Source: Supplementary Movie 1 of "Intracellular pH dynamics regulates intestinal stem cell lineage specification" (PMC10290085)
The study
The authors grow 3D organoids from mouse duodenum in Matrigel. These contain stem cells and their progeny and form crypt and villus regions. They measure intracellular pH and test what it does in the stem cell lineage.

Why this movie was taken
It is part of the basic description of intracellular pH, following one live organoid over the period when crypts form. The cells stably express the pH biosensor mCherry-SEpHluorin: SEpHluorin fluorescence rises with pH, and mCherry serves as the reference. No inhibitor is mentioned for this movie. Left, bright field; right, fluorescence ratio of the two proteins. No colour key is visible in the frames seen, and the paper names the ratio in both directions, so which colour means higher pH is unsure. Filming began about 24 h after seeding; the clock runs 0 to 15 h over 51 frames, about 18 min apart if evenly spaced (the methods say 30 min). Scale bar 20 µm.

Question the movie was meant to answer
How is intracellular pH distributed among the cells of the organoid, and does it change over time?

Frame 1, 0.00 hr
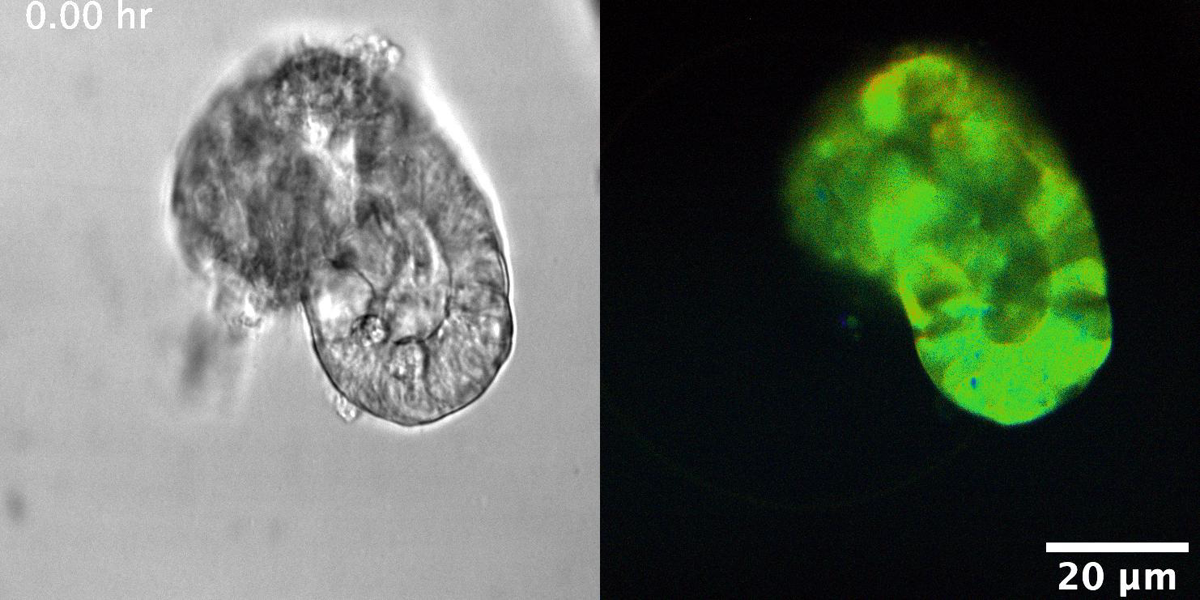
This organoid is a closed, single-layered duodenal epithelium, with apical surfaces facing a central lumen and basal surfaces against Matrigel. In such organoids, Lgr5+ stem cells sit between Paneth cells at the crypt base, where Wnt and Notch signals maintain them; their progeny move up the crypt and become absorptive or secretory cells. Each cell sets its cytosolic pH by balancing metabolic acid production against membrane transport, including proton export by Na+/H+ exchangers such as NHE1. The sensor's ratio asks whether that balance differs with position as a crypt forms.

At the start, the organoid is already polarised into a crypt-like bud, where tall, radially arranged cells curve around a lumen, and a thicker, darker body with shed cells or debris at its edge. Without lineage markers, calling the bud tip the stem cell zone is an inference from shape. The ratio is fairly even across the bud tip, while the body, most clearly its upper part, sits at a different value; blur could contribute. Puncta in bud cells deviate the opposite way. If they are lysosomes, where acid quenches the green protein of such tandem sensors but spares mCherry (PMC6961211), the body is probably more alkaline than the bud. That fits the colonic crypt, where pH is lowest at the bottom (PMC7862550). Dim wedges between bright bud cells probably reflect uneven sensor expression rather than pH.

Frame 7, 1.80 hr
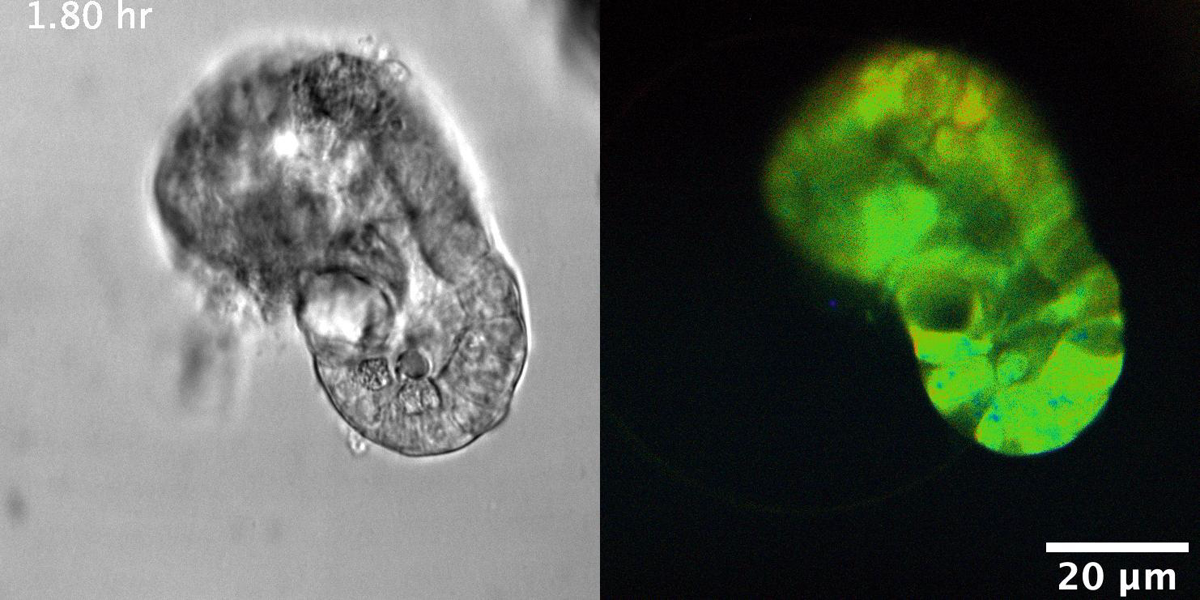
The bud is elongating outward, its tip advancing about 4 µm in 1.8 h while its lumen narrows, as expected for a growing crypt. Two cells packed with coarse granules hold their place beside the lumen at the bud base; they are probably Paneth cells, which strengthens the reading of this tip as a crypt base. By 1.5 h a smooth, sensor-filled sphere appears in the lumen against the base. It is about 5 µm across, only half the height of the wall cells, so it is probably an apical bleb or shed fragment rather than a cell rounding for mitosis. At the bud neck, a sensor-excluding compartment swells within a thin cytoplasmic rim, probably a fluid-filled vacuole, a mucin store or a secondary lumen.

The ratio drifts mildly away from the puncta's value in the body and also along the bud's flanks, while the tip barely moves. If the puncta are lysosomes, this is a slight alkalinisation that starts everywhere except the base. Faster bleaching of mCherry than of SEpHluorin would push the ratio the same way, though it should not spare the tip.

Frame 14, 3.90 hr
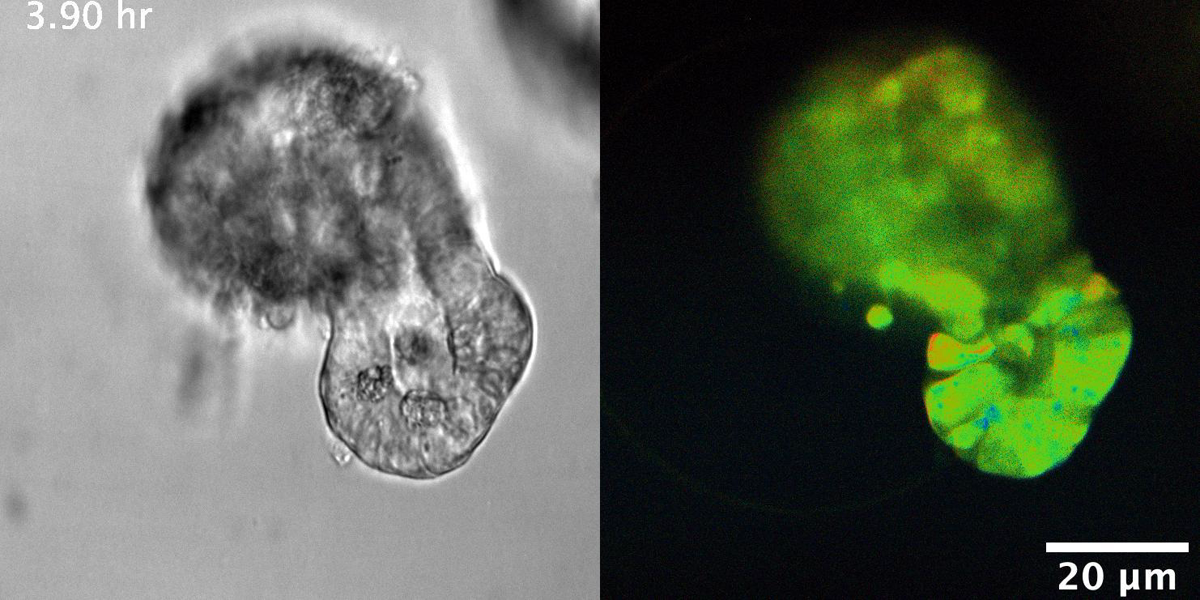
The crypt bud is becoming more distinct from the body as its neck pinches in and its tip rounds, probably through apical constriction at the base and tension at the crypt border. The neck compartment collapses quickly, between 2.1 and 3.0 h, leaving sensor-filled cytoplasm in its place. That fits fluid or mucus discharge better than a stable vacuole, though where the contents went is not visible. A small sensor-filled sphere appears outside the neck by 2.7 h, during the collapse, perhaps a bleb or cell fragment.

The luminal sphere stays undivided for about two hours and by 3.9 h is displaced toward the neck, as a loose bleb or fragment would be. The granule-packed putative Paneth cells hold their places.

From 3.0 h, a wedge-shaped cell at the neck shifts its ratio away from the tip's, opposite to the puncta; a patch across the neck does likewise. If the puncta are lysosomes, these cells are alkalinising ahead of their neighbours. The bud's walls drift the same way and the tip more slowly, so a small base-to-wall difference is opening. The brightest rims could be channel misregistration. The body changes little, but blur weakens that reading.

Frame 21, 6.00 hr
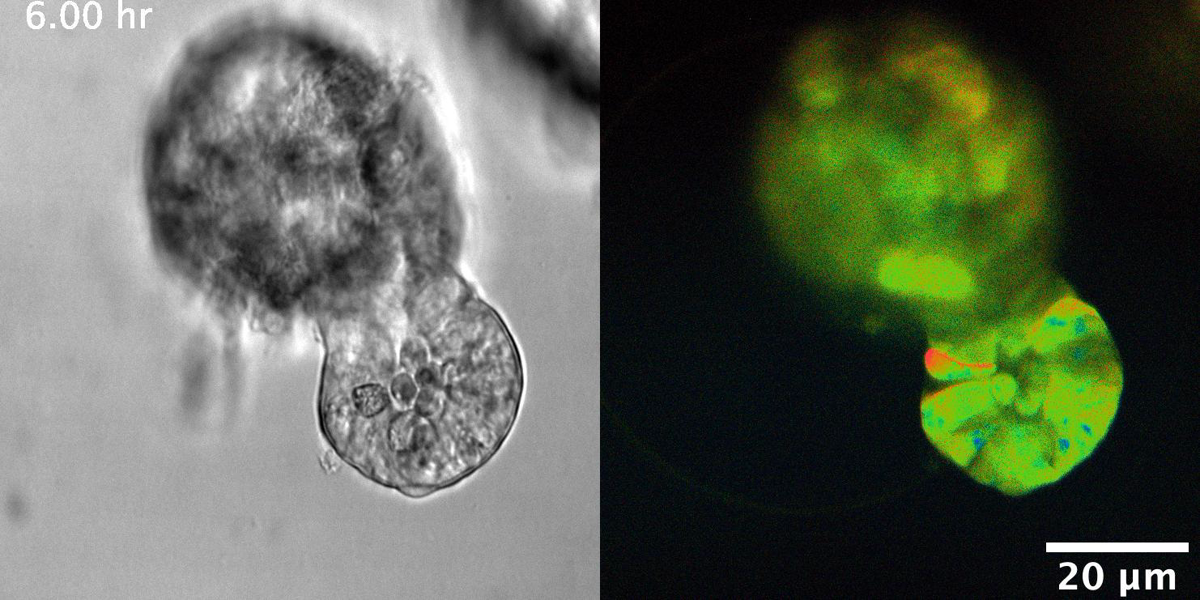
The crypt lumen is filling with rounded bodies as the bud becomes nearly spherical on a tighter neck. The earlier sensor-filled sphere has gone from view by 4.2 h, and smooth spheres without sensor take its place. A faint sensor-filled sphere appears among them at 4.8 h, and by 6.0 h a rosette fills the lumen. Only some of its members carry sensor, suggesting a mixture of apical blebs or cell fragments and fluid or secretory material.

The putative Paneth cell at the very base changes from densely granular at 5.7 h to pale at 6.0 h, while the granular cell on the flank stays sharp, so focus alone is an unlikely cause. Stimulated Paneth cells in enteroids release most granules within 10 minutes (PMC6389922), so discharge could fit between two frames; one frame cannot confirm it.

The wedge-shaped neck cell keeps diverging, most strongly at its basal end. The rest of the bud creeps the same way, walls ahead of the tip. Cytosolic protons equilibrate quickly, so a lasting gradient within one cell would be surprising; channel offset may contribute. The opposite patch only fluctuates.

The sphere outside the neck abruptly loses its sensor signal between 5.7 and 6.0 h but keeps a faint outline in bright field, so its membrane probably became leaky rather than the sphere drifting away.

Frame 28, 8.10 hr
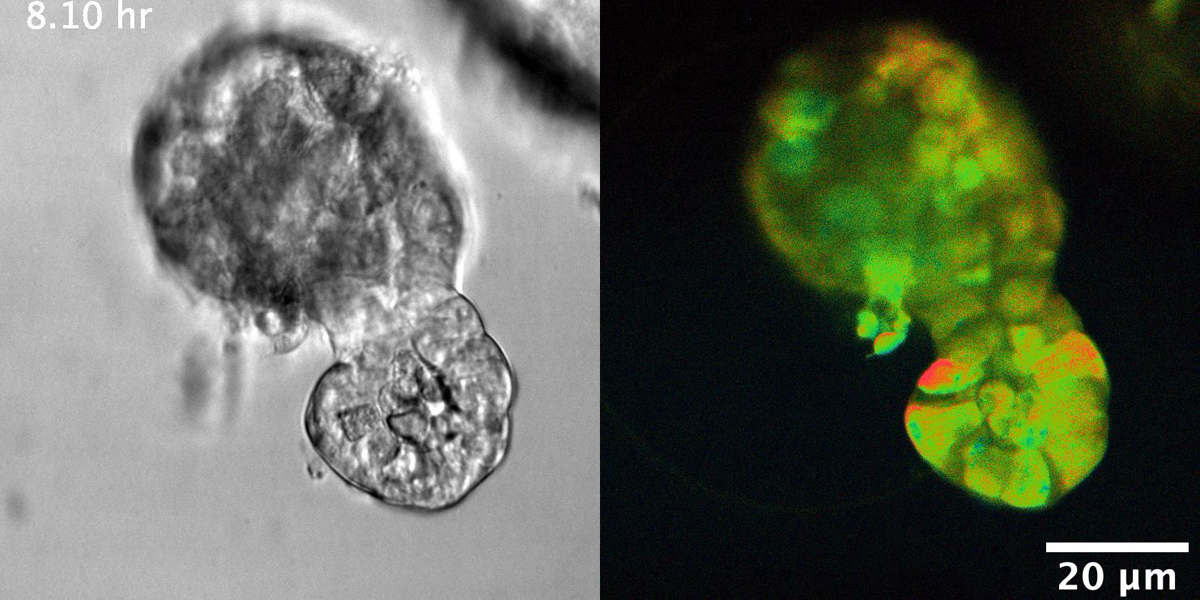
The crypt's pH pattern is spreading at the neck. The wedge-shaped neck cell keeps its divergent ratio, and across the bud the patch I called merely fluctuating now broadens from a thin rim at 7.2 h to most of a cell's basal half by 8.1 h. A change this broad is harder to blame on channel offset. If the puncta are lysosomes, both flanks are alkalinising ahead of the base, as expected if pH rises when progeny leave the stem cell zone. The base is no longer still, however: the whole bud moves clearly the same way and nearly reaches the body's value. A shared shift could be real or partly unequal bleaching. The body is mixed, with cells shifted in opposite directions, so no single gradient spans the organoid.

Beside the wedge cell, a sensor-poor pocket swells by 7.5 h and shrinks to a slit by 8.1 h; at 7.8 h a smooth, rounded profile there dents the granular flank cell. A vacuole or a briefly rounding cell could do this, and no division follows in view.

At the body's underside, sensor-filled blebs erupt outward between 7.2 and 7.5 h and persist as a cluster, probably a dying cell breaking up.

The basal putative Paneth cell splits into smooth compartments at 6.3 h and, after a coarse phase at 6.6 h, becomes a clear, pale block by 7.5 h. Its flank neighbour stays granular, so granule loss or vacuolation is now likelier than defocus. The lumen beside it packs with refractile bodies.

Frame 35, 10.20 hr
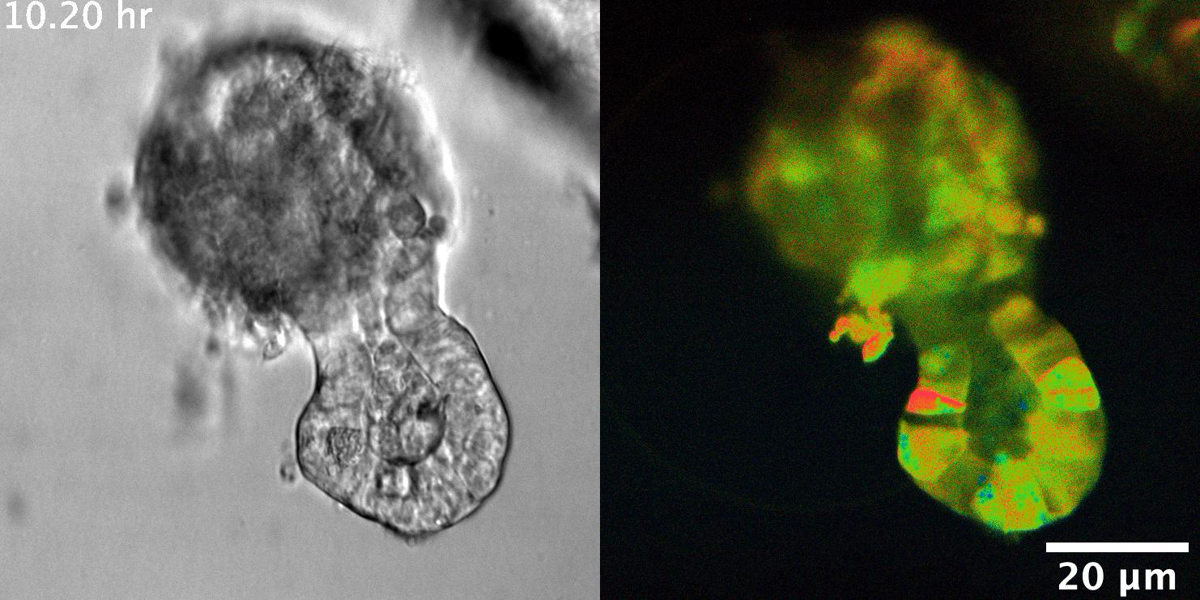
The crypt lumen widens and extends into the neck as the bud lengthens by almost 4 µm. Between 9.0 and 9.6 h the remaining sensor-filled bodies leave this plane, so fluorescence shows a dim, teardrop-shaped cavity, lined on its outer flank by one row of columnar cells. Bright field shows the same space still packed with rounded bodies, so the lumen has not emptied. Its contents are now mostly sensor-free, perhaps leaky fragments or secretory material. The flank granular cell stays put.

The flank pattern I described as spreading does not hold: the broad patch fades after 8.7 h to a streak. The base meanwhile catches up with the walls and body, so the tip-to-wall difference nearly vanishes by 9.6 h. Crypt and body shift together between 8.1 and 8.4 h, which suggests a medium, focus or other imaging change on top of any cell-specific pH. The opposite wedge cell keeps its own shift, but now as a band with a sharp edge, perhaps a thin cell squeezed beside a normal one.

The shed fragments drift strongly the same way from 8.7 h, and a similarly shifted flank cell region on the body is followed by blebs at 10.2 h. If the puncta mark the acid side, the fragments are alkalinising, perhaps by leaking toward medium pH; unequal loss of the two fluorophores is also possible.

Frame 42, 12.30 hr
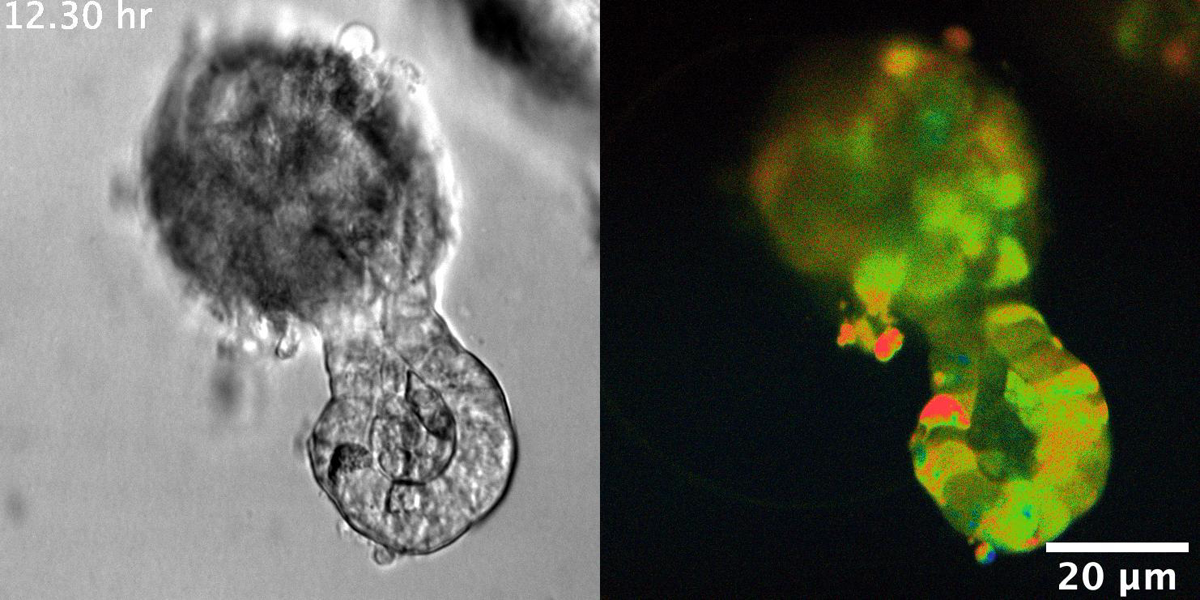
A pH difference between crypt base and walls is emerging again. From about 11.4 h the opposite wall moves further to the presumed alkaline side while the tip stops drifting and holds, so base and mid-wall separate more than at any earlier time. This fits a lower pH at the base than above it, and bleaching shared by all cells cannot explain opposite behaviour. The body's outer flank also returns toward its former ratio, though a focus change may contribute there.

The wedge cell broadens from a band to a basal dome from about 10.5 h and intensifies until, by 11.4 h, much of it sits at the end of the display scale, beyond which further change cannot be read. Its apical edge stays different. That lasting division weakens my squeezed-thin-cell idea; overlapping cells or apical granules in a secretory cell are possible.

The crypt lumen stays packed with rounded bodies, now including a dim, sensor-filled sphere near the base and a pointed, sensor-containing body against the inner flank by 11.7 h. Apical blebbing or secretion is probably adding to material that does not clear through the neck.

Small fragments sit outside the crypt tip from 10.5 h. Their paired opposite extremes suggest channel offset. A bleb swells atop the body from 11.4 h and is shifted by 12.3 h, so shedding continues. The flank granular cell's texture varies with focus and shows no clear degranulation.

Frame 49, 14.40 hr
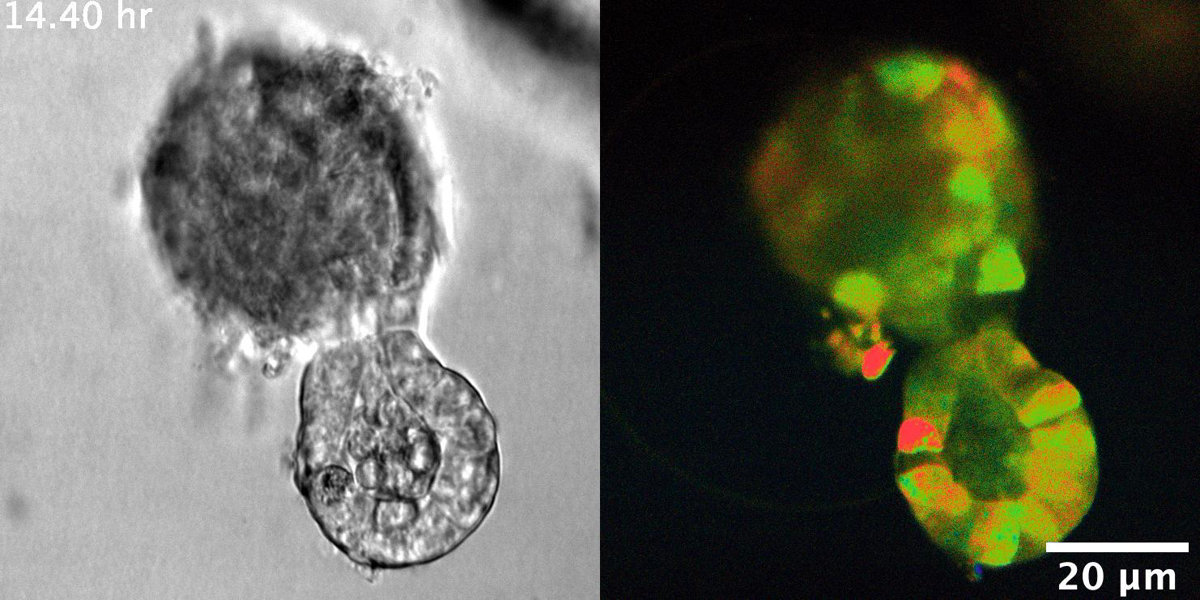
The crypt keeps secreting or shedding into its lumen, which stays packed with rounded bodies. One lobed, sensor-filled body lines the inner flank until 13.5 h, then fades and is gone by 14.4 h; it probably ruptured, dispersed or left focus.

The flank putative Paneth cell, beside the wedge cell, darkens into a large granular mass and then shrinks by 14.4 h to a compact, rounded cluster of granules, while a sensor-poor slit above it widens. Partial degranulation, rounding or tilt could explain this. The basal putative Paneth cell remains a pale, blocky compartment and has not regained its fine granules.

The wedge cell above the slit stays at the end of the display scale while becoming blockier. Across the bud, another cell becomes sharply outlined from 13.8 h, but its basal shift is brief. The mid-walls remain further to the presumed alkaline side than the base, so a base-to-wall difference persists in this plane, with one cell's extreme state standing out above it.

Atop the body, the bleb becomes an isolated sphere with an extreme ratio at 12.6 h. By 12.9 h its sensor is gone but a faint outline lingers, so it probably became leaky or burst. Part of the outer flank below shifts the same way again, so its earlier return was not lasting, though changing focus may contribute.

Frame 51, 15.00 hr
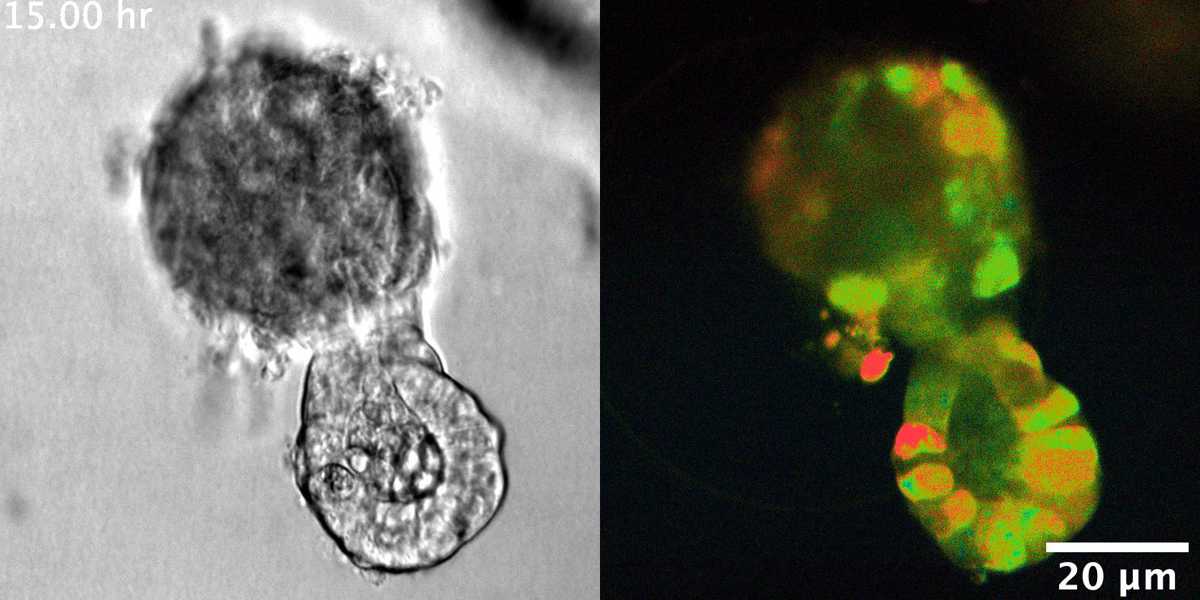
The crypt wall's cells become more distinct, as its smooth outer outline becomes scalloped across from the wedge cell by 15.0 h. There, a dim cell near the neck rounds up and a sensor-poor gap opens beneath its sharply outlined neighbour, already visible at 14.7 h. Local contraction or a squeezed low-expressing cell could cause this, though a shift in focal plane could reveal similar borders.

Below that gap, a block of wall cells moves toward the wedge cell's ratio by 14.7 h and stays there, while the outlined cell does not follow. The wedge cell stays at the end of the display scale. The middle of the base shifts little, so the walls now differ from it more than at any earlier time. If the puncta mark the acid side, the base is the more acidic. The rise is not smooth: neighbours at similar crypt height differ, and cells nearer the neck return toward the base's value, so a base-to-wall difference is overlaid by a cell-by-cell mosaic. Whether the mosaic reflects cell type or stress is unknown.

The lumen remains packed, and the flank cell's putative Paneth granules look paler, with no discharge visible. On the body's flank, one compact sensor-rich cell becomes mottled, through fragmentation or defocus.

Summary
The organoid is a closed duodenal epithelium in which a crypt-like bud grows from a thicker body. Each cell's cytosolic pH reflects acid production balanced against membrane transport. The bud was already present at 0 h. By 3.9 h its neck had pinched in, and its tip advanced about 20 µm over 15 h while tall wall cells stayed arranged around a lumen. Granular cells beside the lumen, probably Paneth cells, suggest this is a crypt base, where such cells normally support stem cells. Rounded bodies filled the lumen by 6.0 h and packed it to the end; most sensor-filled ones left view by 9.6 h, and a few appeared later. The basal putative Paneth cell lost its granular look from 6.0 h. The body shed fragments from about 7.5 h. No division was identifiable, so the movie does not show which cells drove growth.

The biosensor ratio was fairly even across the bud tip at 0 h. One neck cell diverged from 3.0 h and stayed different to the end, while a patch opposite broadened by 8.1 h and faded. The whole bud drifted the same way for about 10 h; the walls then moved on while the tip held.

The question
Largely yes, in this one plane. The ratio differs between cells and changes over time. A small tip-to-wall difference opens by 3.9 h, nearly vanishes around 9.6 h, and from about 11.4 h reappears larger and lasts to 15.0 h. It is uneven: one cell far exceeds its neighbours and some neck cells match the tip. The direction is probably lower pH at the base, higher above it. The opposite-shifted puncta point that way if they are lysosomes, colonic crypts show the same order (PMC7862550), and the authors' legend for this movie, from nigericin-calibrated ratios, reports lower pH at the base and higher at the neck. The legend names the ratio mCherry/SEpHluorin, so the direction on screen is still an inference. No colour key is visible, so pH values cannot be read, and there is no lineage marker. Bleaching, focus changes and channel offset may explain part of the shared drift.

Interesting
One neck cell keeps a divergent ratio for about 12 h and reaches the end of the display scale by 11.4 h. It could be committing to a secretory fate or be stressed. I am confident of the divergence, but unsure of its cause and that every frame shows exactly the same cell. Lineage and death reporters, imaged in 3D with an unclipped scale, would help.

The basal putative Paneth cell turns from densely granular at 5.7 h to a clear, pale block by 7.5 h while its flank neighbour stays granular, and it has not recovered by 15.0 h. Degranulation is plausible: stimulated Paneth cells in enteroids discharge within minutes and need many hours to refill (PMC6389922). Vacuolation is an alternative. A lysozyme or zinc-granule label could test this.

Shed fragments drift strongly toward the neck cell's side by 12.3 h, after lying well on the other side at 7.8 h. Two shed spheres lose their sensor within one frame while leaving a faint outline, so membranes do become leaky. Equilibration with the medium or unequal loss of the two fluorophores could explain the drift. The drift is clear, the mechanism a guess. A caspase reporter and a membrane-impermeant dye could separate these.

